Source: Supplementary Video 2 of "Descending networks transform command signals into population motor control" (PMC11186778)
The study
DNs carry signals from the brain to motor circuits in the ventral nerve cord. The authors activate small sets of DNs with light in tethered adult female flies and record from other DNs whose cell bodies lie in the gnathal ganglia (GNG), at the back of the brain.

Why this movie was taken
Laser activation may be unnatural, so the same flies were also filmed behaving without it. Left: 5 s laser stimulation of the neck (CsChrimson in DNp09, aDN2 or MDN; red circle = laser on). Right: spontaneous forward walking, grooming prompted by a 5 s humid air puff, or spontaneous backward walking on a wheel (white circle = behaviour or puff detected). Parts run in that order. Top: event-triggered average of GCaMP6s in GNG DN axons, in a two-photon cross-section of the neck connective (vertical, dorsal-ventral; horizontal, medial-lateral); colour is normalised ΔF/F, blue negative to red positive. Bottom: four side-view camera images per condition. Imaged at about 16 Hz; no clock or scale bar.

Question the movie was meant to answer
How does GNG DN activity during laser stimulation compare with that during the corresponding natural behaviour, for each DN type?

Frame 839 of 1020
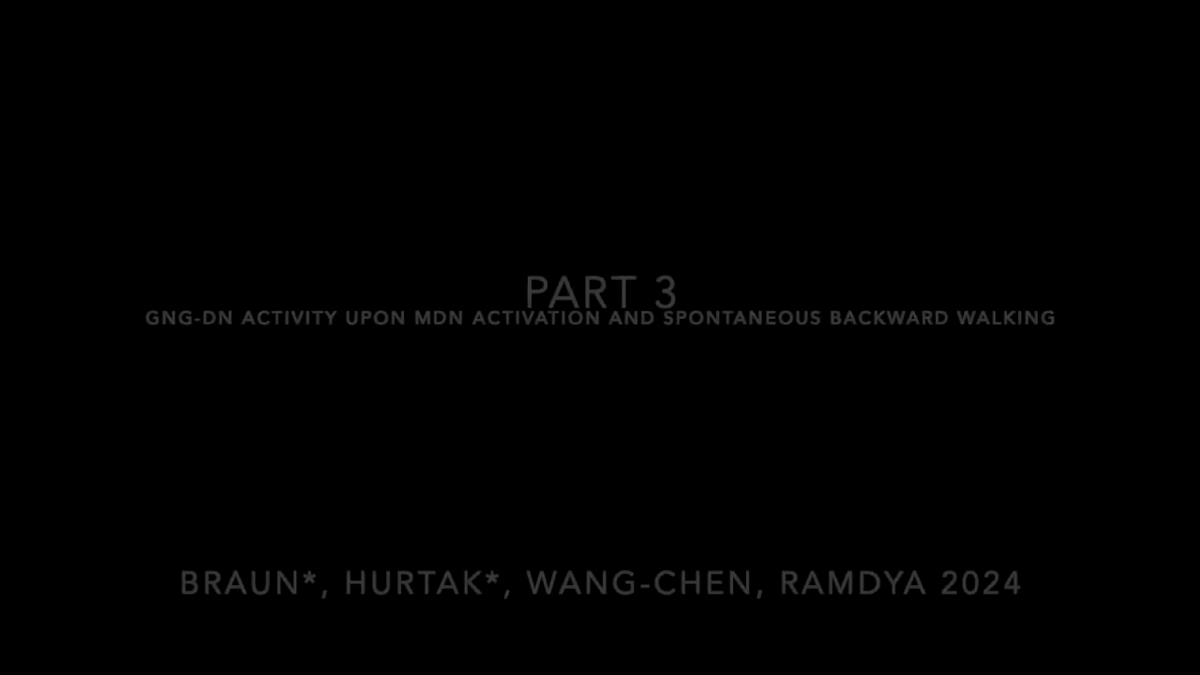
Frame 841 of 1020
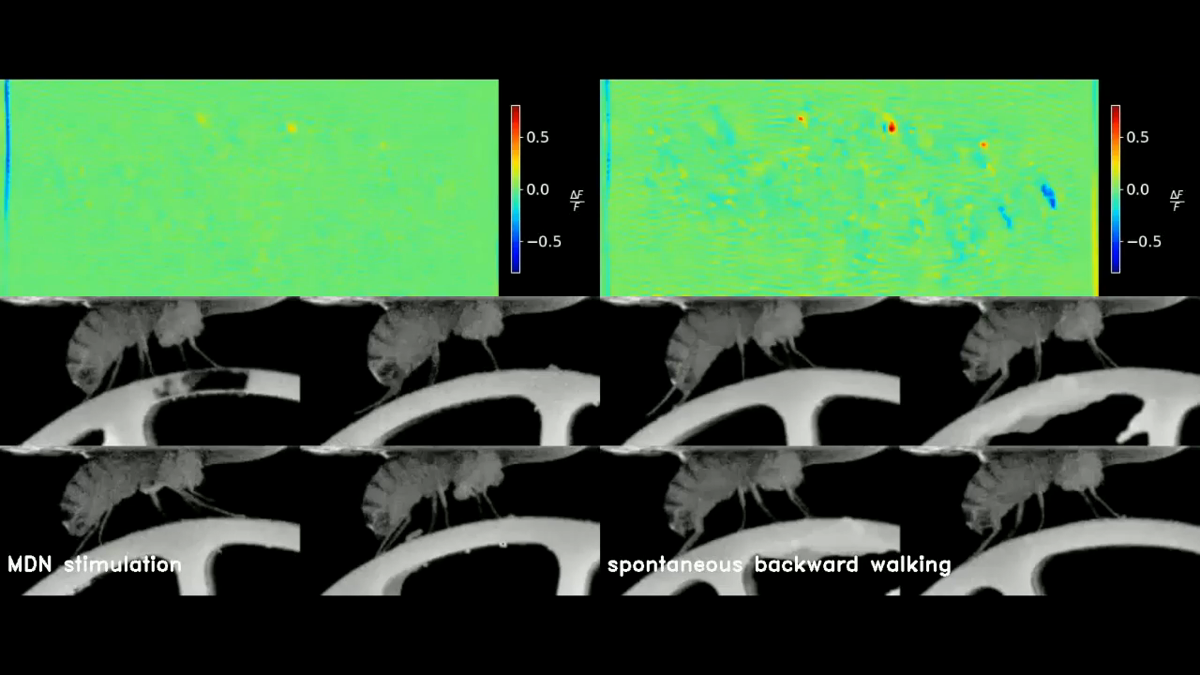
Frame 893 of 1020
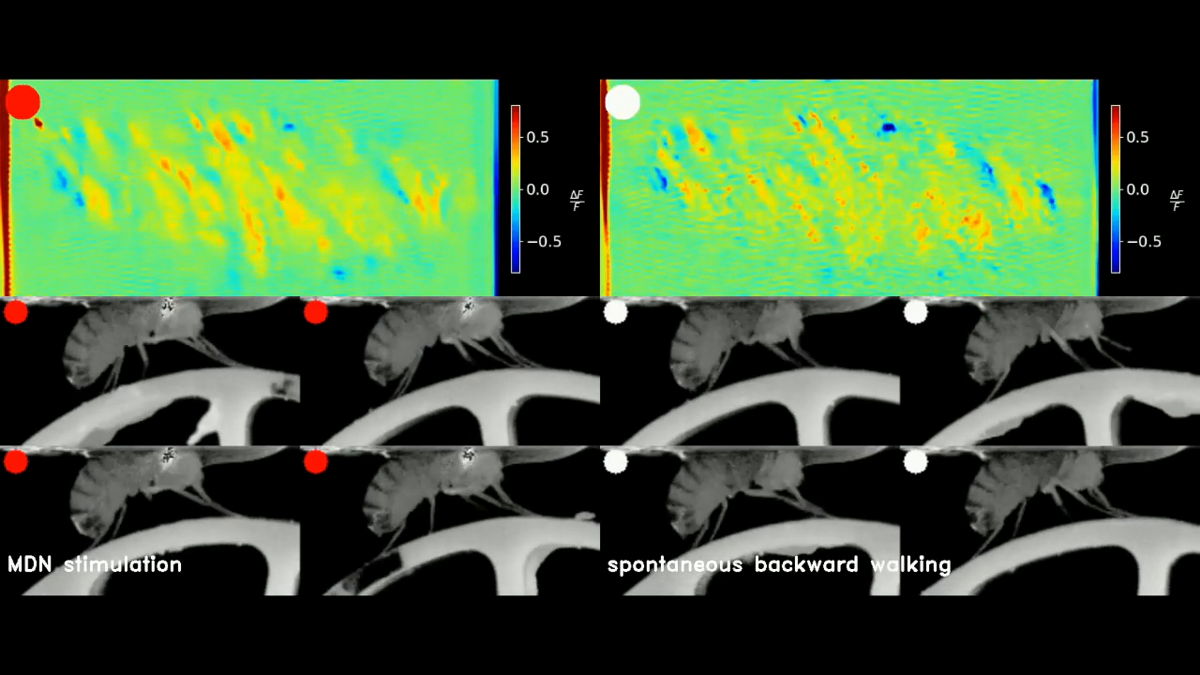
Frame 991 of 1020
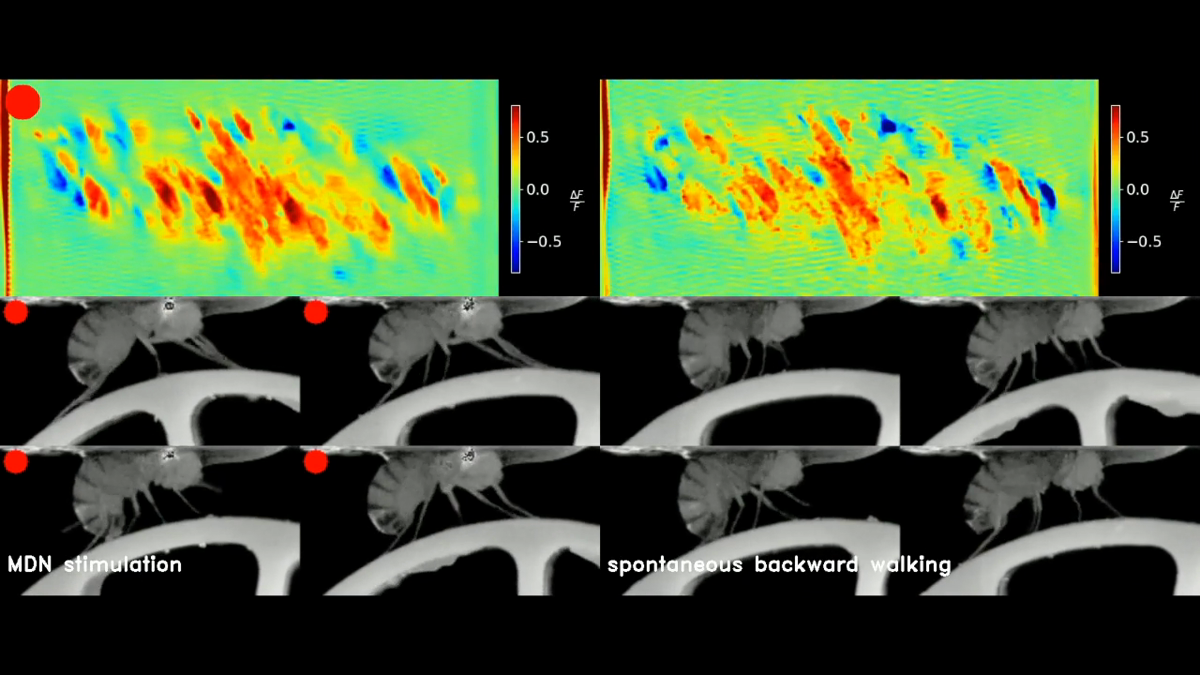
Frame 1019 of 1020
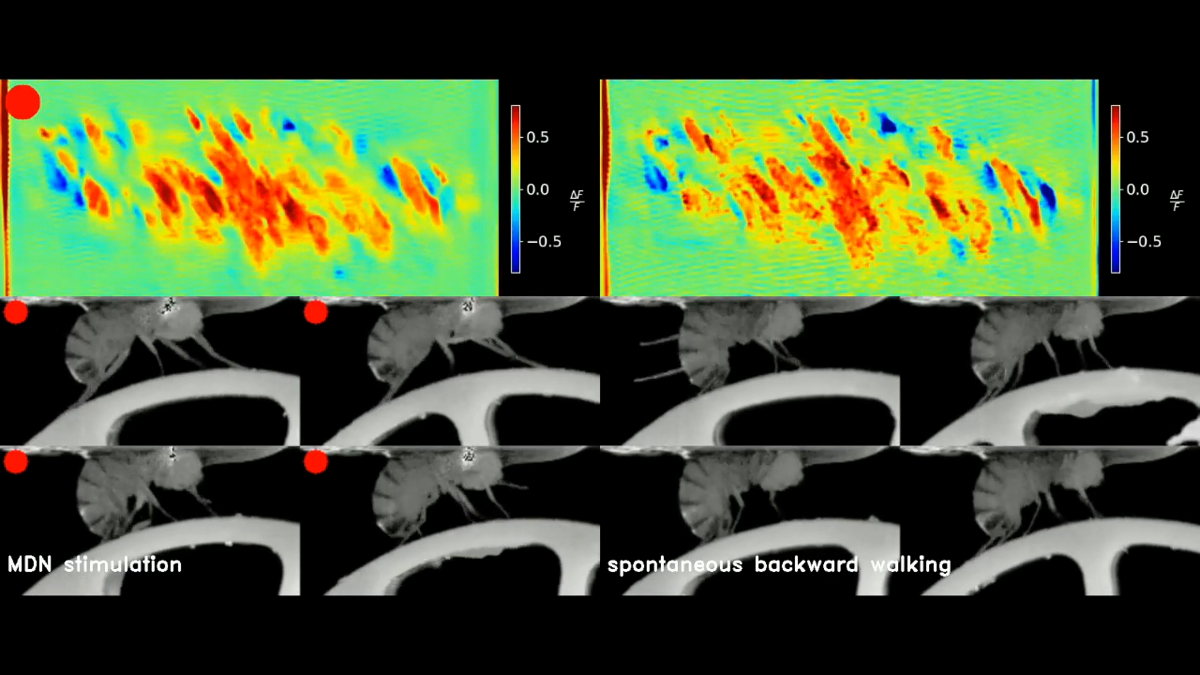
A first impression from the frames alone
Medial calcium keeps rising after natural backward walking has mostly slowed. Seen: the marker is gone by 907, and earlier viewing found the wheels slowing soon afterward, yet the medial signal strengthens to 991 and again to 1019, when the trials differ: one seems to step forward, one restarted backward stepping and one lifts its hindlegs clear of the wheel. The MDN map rises almost in parallel. Established: indicator decay can prolong a signal but cannot by itself make it rise. Inference: these DNs may integrate or hold a state after a backward bout, or report arousal or varied leg movement. The four views may not represent the whole average.

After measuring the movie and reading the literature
Calcium climbs after brief backward walks
In one fly, average calcium in a bundle of descending nerve fibres kept climbing for about four seconds after a one-second backward walk, but the filmed legs mostly kept moving and the calcium sensor is slow, so this need not be a stored memory of the walk.

The test that would decide the cause could not be run: the movie gives one average of 21 bouts, and only four are visible, so trials with still legs cannot be separated.

What is seen, in one fly, is that average medial calcium in the neck axons rises from 0.126 just after the marker vanishes to 0.204 three seconds later and 0.250 near the end, with little background change. The climb slows, then quickens in the last second. It is not uniform. Of 23 peaks chosen on the early map, 12 end higher and 6 lower, and by 3-4 s 10 are up and 9 down. Choosing late peaks gives 17 of 19 up, a biased count. The regional rise is real; an axon-by-axon rise is not shown.

The marker needs correction. It lasts exactly one second in both spontaneous-walking parts, matching the legend's criterion. It marks detection, not offset.

The wheels do slow sharply, yet the animals are seldom still. Leg motion exceeds twice its pre-bout level in 11 of 16 later trial-bins; all four bins of one trial count against, because that fly was already moving. Around four seconds one trial restarts backward and another goes forward.

A one-second drive through the laboratory's kernel should fall, and fits poorly (R2 0.25). So drive must outlast the first second. But that kernel decays over 3.3 s, and I measure about 3 s after laser-off elsewhere. Deconvolved with it, the drive is flat or slightly falling until the final second, then rises; it follows wheel speed (r 0.76, robust to leaving out any trial). The leg link is weaker (r 0.57) and vanishes without the restarting trial. With 1.5 s decay the drive itself rises, and only wheel speed still correlates. A plain step fits better than the legs, and the early-trained leg model undershoots the end.

MDN stimulation gives similar late maps (0.79), but those flies mostly kept walking backward. In another MDN fly the fixed medial box showed no rise, though active pixels did. DNp09, aDN2 and puff signals peak by about three seconds, and forward walking has no medial rise, so kinetics do not impose this shape everywhere.

Extended Data Fig. 2c plots both the early drop in backward probability and ROI responses deepening to about five seconds; the text does not discuss it, and main Fig. 2 shows stimulation only. Nearest integration precedent is an ascending class.

I favour continued or resumed movement plus a slow indicator (about 60%), with a held state at about 20%. Sorting trials by stillness would decide.

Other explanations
1. Indicator decay alone after a 1 s burst: rejected, R2 0.25.
2. A held or integrating state after the bout (about 20%). FOR: published ROI responses deepen to about 5 s and many persist towards 10 s, when mean velocity is near zero; a plain sustained step fits slightly better than leg motion; with a faster assumed decay the drive itself rises. AGAINST: legs mostly moving in 3 of 4 shown trials; only 12 of 23 early-chosen peaks end higher, 6 lower; a 3.3 s decay needs no hold in this window. Not tested: trials with still legs.
3. Arousal, posture or hindleg lifting rather than locomotion (about 12%). FOR: repeated hindleg lifts. AGAINST: wheel speed tracks the deconvolved drive better than leg motion; not separable from stepping here.
4. Tissue shift or imaging artefact as the main cause (about 8%). FOR: adjacent blue and red stripes at the edges; motion correction used GCaMP itself with no red reference; depth shifts untested. AGAINST: map registration moves at most 0.2 px with no late shift, background little changed.
5. Display scaling, repeated frames or saturation: rejected.

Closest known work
Nearest is the source, PMC11186778 (opened): same fly and data, both curves plotted. Left as new: only the measured statement that the drive must outlast the first second, and the comparison with wheel and legs in four trials.
PMC9605690 (Aymanns 2022; opened by keyword): DN populations in the same connective; about 60% encode walking; warns that slow GCaMP6s raises signals in the next behaviour and convolves behaviour with a 3.3 s decay. Differs: backward walking not analysed because scarce and brief.
PMC10076225 (Chen 2023; opened by keyword): an ascending-neuron cluster ramps over proboscis-extension trains, best fitted by a window over 10 s. Differs: neuron class and behaviour.
PMC6197219 (Chen 2018; opened by keyword): MDNs active around brief backward bouts. Differs: MDNs, not GNG DNs.
PMC10168698 (eLife 2023; abstract opening only): brain-wide activity tightly tied to walking bouts. In 7 searches I found no paper reporting GNG DN activity rising after adult backward walking.

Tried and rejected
Ramp-against-integral fits of wheel rotation: R2 0.04-0.69 at 1-3 s decay, 0.93-0.99 with near-perfect integration; a ramp fits almost any integral, so these are not evidence for integration. The sharper, deconvolved test replaced them, and it weakened the leg-motion claim while favouring wheel speed; the shifts are few and autocorrelated, so its p values are rough. Kinetics forcing a 5 s rise in every condition: rejected, since medial signal peaks near 2-3 s and falls under DNp09, aDN2 and puff grooming; spontaneous forward walking, with the same 1 s marker, gives a slightly negative medial signal and its few active pixels halve from about 2 s to 4.5 s. My earlier statement that most peaks rise rested on late selection; early selection gives 12 of 23. In Supplementary Video 1 a fixed medial box showed no response in that different MDN fly, so active-pixel masks were used; this speaks against a general medial rise. The first attempt failed on marker detection.

